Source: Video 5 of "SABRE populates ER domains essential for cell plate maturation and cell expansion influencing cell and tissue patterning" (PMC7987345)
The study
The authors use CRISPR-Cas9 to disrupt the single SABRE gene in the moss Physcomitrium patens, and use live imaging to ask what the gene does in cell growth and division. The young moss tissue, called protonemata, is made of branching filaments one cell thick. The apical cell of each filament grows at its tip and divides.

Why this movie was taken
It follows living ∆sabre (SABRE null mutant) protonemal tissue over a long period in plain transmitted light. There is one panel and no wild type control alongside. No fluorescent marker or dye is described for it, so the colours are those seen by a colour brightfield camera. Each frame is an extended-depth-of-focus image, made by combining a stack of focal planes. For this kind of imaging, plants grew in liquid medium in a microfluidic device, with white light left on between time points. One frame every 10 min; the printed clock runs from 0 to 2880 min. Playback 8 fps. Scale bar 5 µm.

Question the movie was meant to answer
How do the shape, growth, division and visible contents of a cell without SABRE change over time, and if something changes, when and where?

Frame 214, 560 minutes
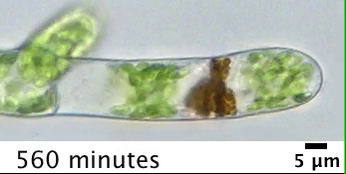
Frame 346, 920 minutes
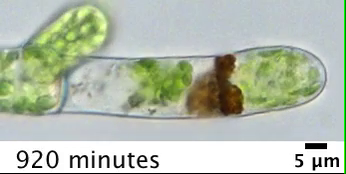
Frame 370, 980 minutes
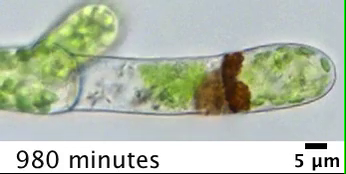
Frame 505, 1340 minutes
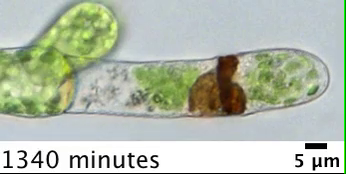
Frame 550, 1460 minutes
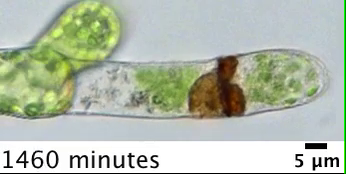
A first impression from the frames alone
Neighbour starts a tan wall pad about three hours before the adjoining cell loses its chloroplast structure. Seen: a pale tan layer appears on the neighbour's side from about 740-760 min, while chloroplasts in the subapical daughter still change shape. Those chloroplasts lose their outlines only at about 950 min. The layer is amber by 1160 min, then stays thin and yellow-amber for more than a day. It never becomes dark brown like the failed plate. Known: plants, including mosses, can reinforce walls with phenolics or callose next to damage. Inference: the neighbour senses leakage, a turgor drop or a damage signal from a failing but not yet dead cell. The different colour suggests a different composition from the plate deposit.

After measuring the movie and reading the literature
Living moss cell pads wall beside dying neighbour
In one moss filament whose end cell failed to divide and died, the living cell next door carries a tan layer along their shared wall that turns amber after the dying cell collapses and lasts more than a day; whether it was made before the neighbour was already dying cannot be told.

First, what could not be tested. This is one living-dying cell pair in one movie (1 of 1). There is no viability dye, composition stain or 3D view, and none of the four other movies opened has a comparable pair. So the claim that the neighbour acts before the adjoining cell loses integrity is untested.

What is seen. A ∆sabre tip cell fails to divide; its plate browns and its subapical half dies. On the older neighbour's side of the finished wall lies a tan layer. Its least-green pixels shift from a* -4.7 to -0.7 relative to background between 360-640 and 660-930 min. It later turns amber: b* rises from 7 to 32, in a crescent about 2 µm thick, and amber is still visible at 2870 min. The live-live walls inspected in Videos 1 and 2 lack it.

What goes against the reading. The layer appears within a single 10-min step, 650-660 min, because a chloroplast leaves the wall; sharpness is unchanged. The reddest earlier frames overlap the later tail. The neighbour's own side-wall strip also yellows, from 18 to 28, and the background drifts by -3, so only about 15 of the 25-unit amber rise is special to this wall. The dying cell had a brown plate by about 230 min, clumped chloroplasts by about 490 min, and debris in its vacuole from 720-760 min, close to when the tan layer is unmistakable.

Timing that holds. Chloroplast outlines are lost at about 940-960 min. The cell shortens at 930-960 min, its vacuole darkens, and the living cell's wall domes into it, which looks like turgor collapse (inference). The visible tan layer precedes that; most of the amber follows it.

Reading. A wound-type wall layer made by the survivor is the best explanation, about 0.55. A true start before loss of integrity is about 0.25. The main rival, 0.35, is that the early zone is uncovered cytoplasm and deposition starts after collapse. General staining by leaked pigment is less likely, since the dead cell's side wall stays nearly colourless. Cause, sensing and chemistry are inference only.

Source and literature. The paper treats only the brown plate and its callose; Figure 3D is cropped and ends at 680 min, and Figures 7, 8 and Figure 7-supplement 1 do not show this wall. The nearest opened paper, PMC4613308, reports wall phenolics and chloroplast movement toward an infected neighbour. New here is one pathogen-free example, in time-lapse, on a filament cross wall. It is a new case of a known kind.

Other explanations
(a) Early tan zone is chloroplast-free cytoplasm uncovered by a moving chloroplast, and the real deposit starts only after collapse (about 1060 min): 0.35. For: chloroplast leaves at 650-660 min; chloroplast-free gaps seen earlier. Against: those gaps were mostly less red, and brighter at 380-520 min.
(b) Passive staining of the wall by pigment from the dying cell or plate: about 0.15. For: amber rises after collapse. Against: dead cell's side wall is not amber; layer is on the living side.
(c) Optics (colour fringe, or domed wall seen obliquely): about 0.07. For: coloured fringes exist, the wall domes, background b* drifts. Against: tan precedes the dome; amber far exceeds the drift.
(d) Chloroplasts or green cytoplasm pressed on the domed end and yellowing with the cell: about 0.1 for the amber phase. For: side-wall strip also yellows. Against: excess of 15 b* and an orange hue by eye.
(e) Layer on the dying side: about 0.03; 3D unresolved.

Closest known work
Nearest opened: PMC4613308 (passages): P. patens walls take up phenolics on fungal attack, and chloroplasts in uninfected cells next to an infected one move to the shared wall. Same: neighbour responds beside a damaged cell. Different: pathogen present, leaf tissue, no timed layer on a cross wall.
PMC3335576 (opened, passages): darkly pigmented papillae in moss walls, phenolics and callose under infection.
PMC8401727 (opened, passages): safranin-stained wall reinforcement, papillae cited.
PMC2174466 (opened, passages): browning and autofluorescence mostly in the dying cells.
PMC12316476 (opened, passages): leaf cells facing a wound reprogramme; no wall layer in passages read.
PMC7987345 (opened, source): brown failed plate and abnormal callose, not the neighbour.
PMC6900583 and PMC6687729: search entries only, not opened.
Left as new: one time-lapse of such a layer on a filament cross wall beside a cell dying from failed division, with no pathogen seen.

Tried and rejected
First wall tracker drifted and was replaced by a search around hand-set anchors. A fixed tan threshold failed: the dying side also scored tan as debris greyed it. My first idea that a focus change caused the 650-660 min step was wrong: sharpness is flat and a chloroplast moves. Pad redness does not track sharpness (rho 0.22, p 0.25). Side-wall control showed that part of the yellowing is not pad-specific. Video 2 cross wall varies with focus, with one isolated reddish dark value (a* +3.7) but b* near zero or low. Ten literature searches found no report of this exact layer; weak evidence of absence.

